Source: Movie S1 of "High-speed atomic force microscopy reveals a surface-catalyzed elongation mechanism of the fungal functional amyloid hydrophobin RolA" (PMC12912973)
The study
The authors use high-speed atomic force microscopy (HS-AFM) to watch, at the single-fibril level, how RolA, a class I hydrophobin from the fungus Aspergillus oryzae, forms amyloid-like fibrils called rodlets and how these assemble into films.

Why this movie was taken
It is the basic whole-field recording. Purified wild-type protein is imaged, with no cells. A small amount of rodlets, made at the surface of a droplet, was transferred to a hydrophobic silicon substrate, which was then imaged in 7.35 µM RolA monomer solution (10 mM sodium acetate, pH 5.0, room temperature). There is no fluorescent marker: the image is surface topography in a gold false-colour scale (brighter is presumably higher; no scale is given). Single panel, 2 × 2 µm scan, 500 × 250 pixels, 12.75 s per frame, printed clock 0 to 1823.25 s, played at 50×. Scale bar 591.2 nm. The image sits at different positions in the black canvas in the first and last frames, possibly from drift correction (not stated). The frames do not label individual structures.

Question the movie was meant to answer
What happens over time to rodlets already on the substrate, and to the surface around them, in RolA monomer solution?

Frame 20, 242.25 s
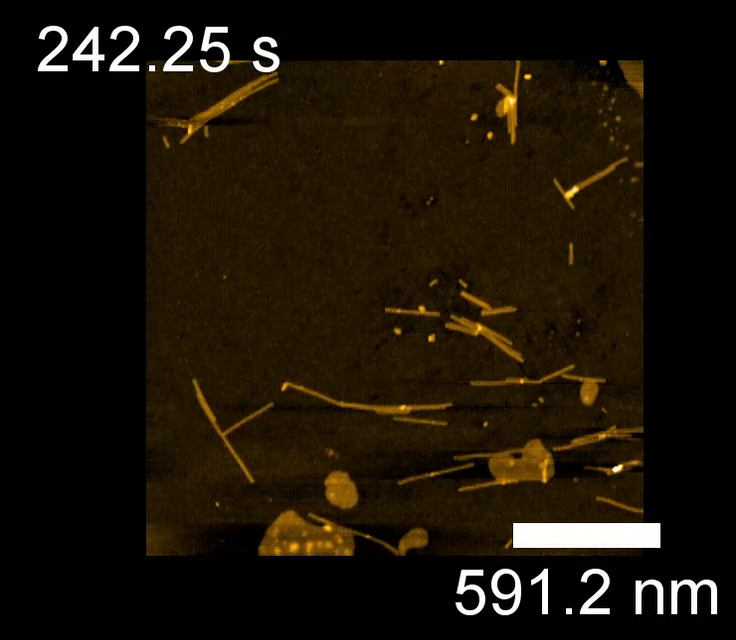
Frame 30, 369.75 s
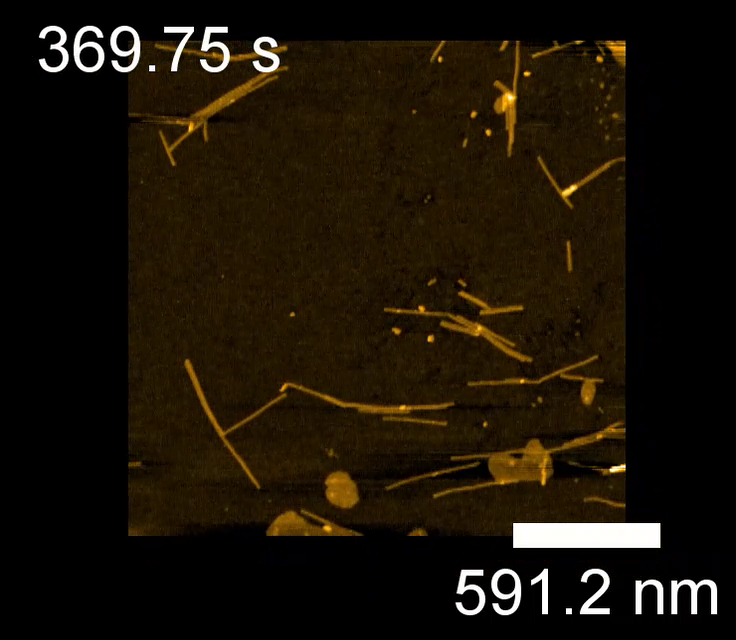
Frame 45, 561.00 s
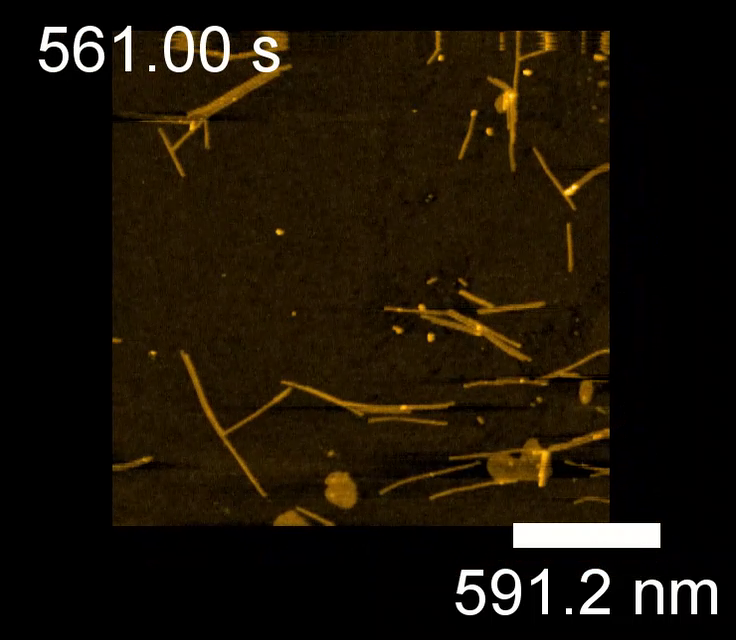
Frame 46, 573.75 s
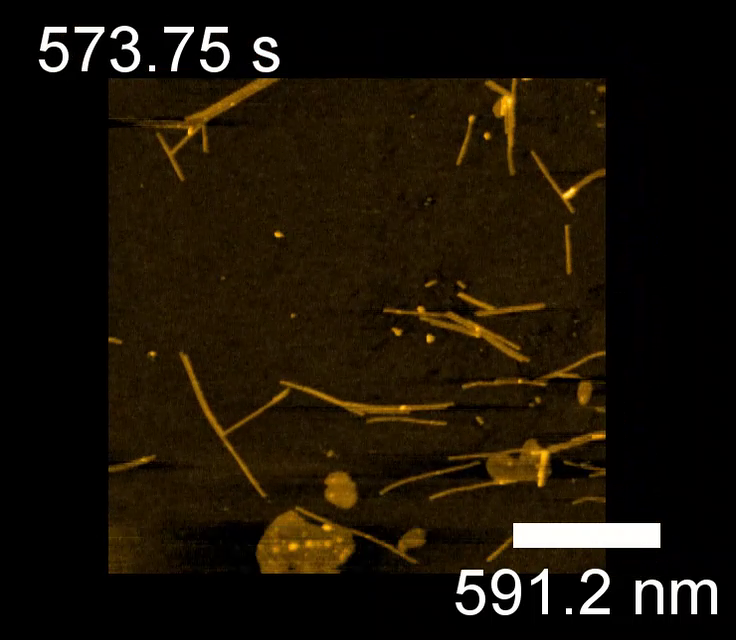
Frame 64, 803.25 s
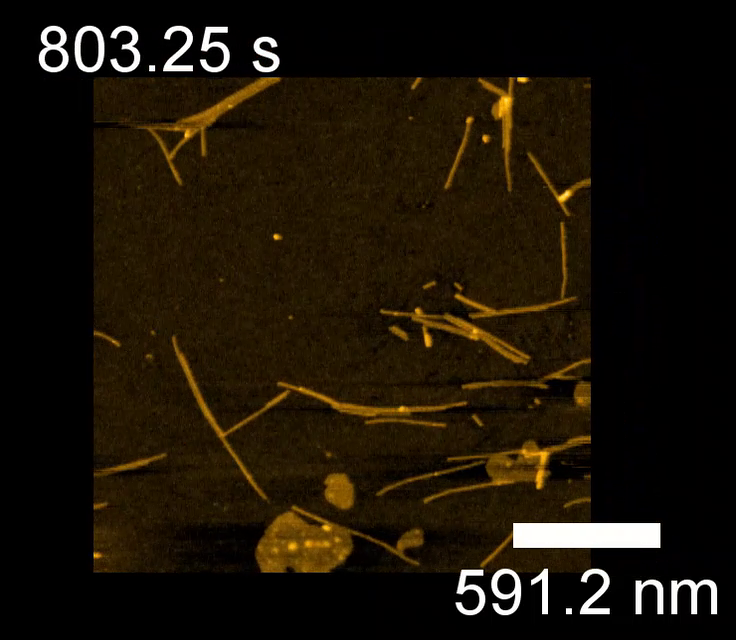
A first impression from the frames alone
A short fragment caps a rodlet end as a hook, disappears when a neighbour arrives, and both capped-end growth and a second strand start from that spot. Seen: a short bright fragment lies beside the oblique rodlet at 0 s, has a different orientation at 12.75 s, and forms a hook on the rodlet's left end by 102 s. That end then stays nearly fixed until the hook disappears at about 395 s, shortly after the T's side arm arrives (about 306 s). Afterwards the same end projects past the meeting point, by roughly 40 nm at 561 s and 90 nm by 1211 s (my readings from the close-ups). From about 484 s a second strand grows along the side arm from this place. Inference: the fragment may have capped the end, then been displaced or realigned onto the side arm's flank, where it seeded the second strand. The notes treat the hook's loss and the second strand as separate events. Capping, uncapping and reuse of one fragment as a lateral seed would link pausing to bundling. Tip removal of the hook and independent strand nucleation are alternatives.

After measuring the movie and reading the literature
Loose rodlet piece docks and bridges two fibrils
In one event out of one, a short loose piece of fungal protein fibril sticks to the end of one fibril and, after a second fibril grows up to it, a lower link joins the two for about 90 seconds; it is untested whether the piece blocked growth or started the extra strand that then appears, and both also happen in this movie without any such piece.

RolA rodlets grow in bursts and bundle by growing alongside one another. The first reader proposed that one fragment capped a rodlet end and was then reused to seed a second strand on a neighbour. The event is real, but it is a single event, and both causal links fail to stand out against fragment-free comparisons in the same data.

Seen: a bright piece about 30 nm long lies beside the oblique rodlet and swings between orientations. At 89 s it joins the rodlet's left end. The end then shows no net growth for about 395 s. The T's side arm arrives at 280-306 s and its tip stays there. At 395 s the hook loses its extra brightness in one frame while neighbouring features do not change. It does not simply vanish, as the reader wrote: a rodlet-height link in almost the same orientation joins the two rodlets until 484 s, then parts from the oblique end. The oblique end resumes, about 23 nm by 561 s and 70 nm by about 1,120 s. Near the arm's tip the signal doubles at about 520-600 s, and this strand spreads to the junction.

Inferred: that hook and link are one piece. Orientation and place favour it; about a quarter of the local signal is lost, so removal followed by fast growth into the gap remains possible. Raw heights would be needed.

Seeding: the strand starts close to the piece's last position. But the T's long bar gains a second strand near its tip at frame 14 and spreads it to the junction by about frame 23 with no fragment seen. A fragment is therefore not needed, and I put seeding at about 0.3.

Capping: growth resumes as the link lets go. But the same end later stalls with nothing attached, and the paper's dwell histograms have tails beyond 400 s for single, preexisting, fast and slow ends. The ordinary pause state is the better account; capping is about 0.1-0.15. Tip forces could have driven the movement or release and were not tested.

There is no replicate: S2 and S3 are crops of this field without the hook. The paper covers pausing, contact-stopped ends and growth along a neighbour; I found no docking, bridging or partner change there. Elsewhere, growing ends join fibril sides, fibrils arise on fibril surfaces, and protofibrils bind fibril sides. What is left as new is one anecdote: a mobile piece docking on an end and a bridge then forming to a neighbour. Raw heights for frames 28-48 and recordings at lower force would settle it.

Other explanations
(A) The tall piece left or was swept off at frame 32 and an end grew into the gap. For: one-frame height drop and about 25% signal loss. Against: the link keeps the hook's orientation, and about 30 nm in one frame is about twice the arm's fastest burst (about 113 nm in 102 s, a check tip positions). About 0.3.
(B) Ordinary second-strand growth near a tip, unrelated to the piece. For: the T's long bar shows it at frame 14 with no fragment seen (the crop of it in S3). Against: the strand starts near the piece's last position just after release. About 0.6 for the strand's origin.
(C) Ordinary pause state for the stalled end. For: tails of Figs 2C, 4B and S2B past 400 s and later uncapped stalls of the same end. Against: growth resumes within a few frames of release. About 0.85.
(D) AFM tip drove movement and release. For: orientation changes within one scan in frame 3; tapping-mode imaging. Untested; compatible with all of the above.
(E) Contrast change or splice at 395 s: rejected.

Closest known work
Nearest: PMC12912973 (opened), the same recording; it explains the pause and the second strand as kinds of event. Left as new is one dock, height drop and bridge sequence.
PMC2951901 (opened, passages): HS-AFM of lithostathine; a growing end joins another fibril's side (false branch), and zipper-like lateral association. No fragment bridging two fibrils or changing partners in the passages read.
PMC12203585 (opened, passages): HS-AFM of huntingtin; aggregates on a fibril surface become a second fibril growing along it; they are not seen to come from another fibril's end.
PMC7898819 (opened, passages): Abeta and lysozyme oligomers/protofibrils bind fibril sides and increase bundling (lysozyme), inhibit secondary nucleation and do not interfere with elongation (Abeta); not followed as single events in the passages read.
PMC10404690 (search abstract only): MAP2 caps tau fibrils; a different protein as cap.

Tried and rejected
First axis placements for the end and arm traces were off by about 10 px and were redone. Cumulative phase correlation disagreed between regions because structures grow, so canvas coordinates were used; the tracked speck moved about 1-3 px between the windows compared (4-12 nm). Bright-threshold tracking fails after frame 31, so local sums were used. Arm-tip values at frames such as 22, 40 and 60-62, and oblique-end swings after frame 93, are threshold artefacts or noise. My first version rated the pause unusual from the exponential mean; the published histograms show it is not. It also rated transfer seeding at about 0.5; the fragment-free T bar lowered it. No height calibration was available.

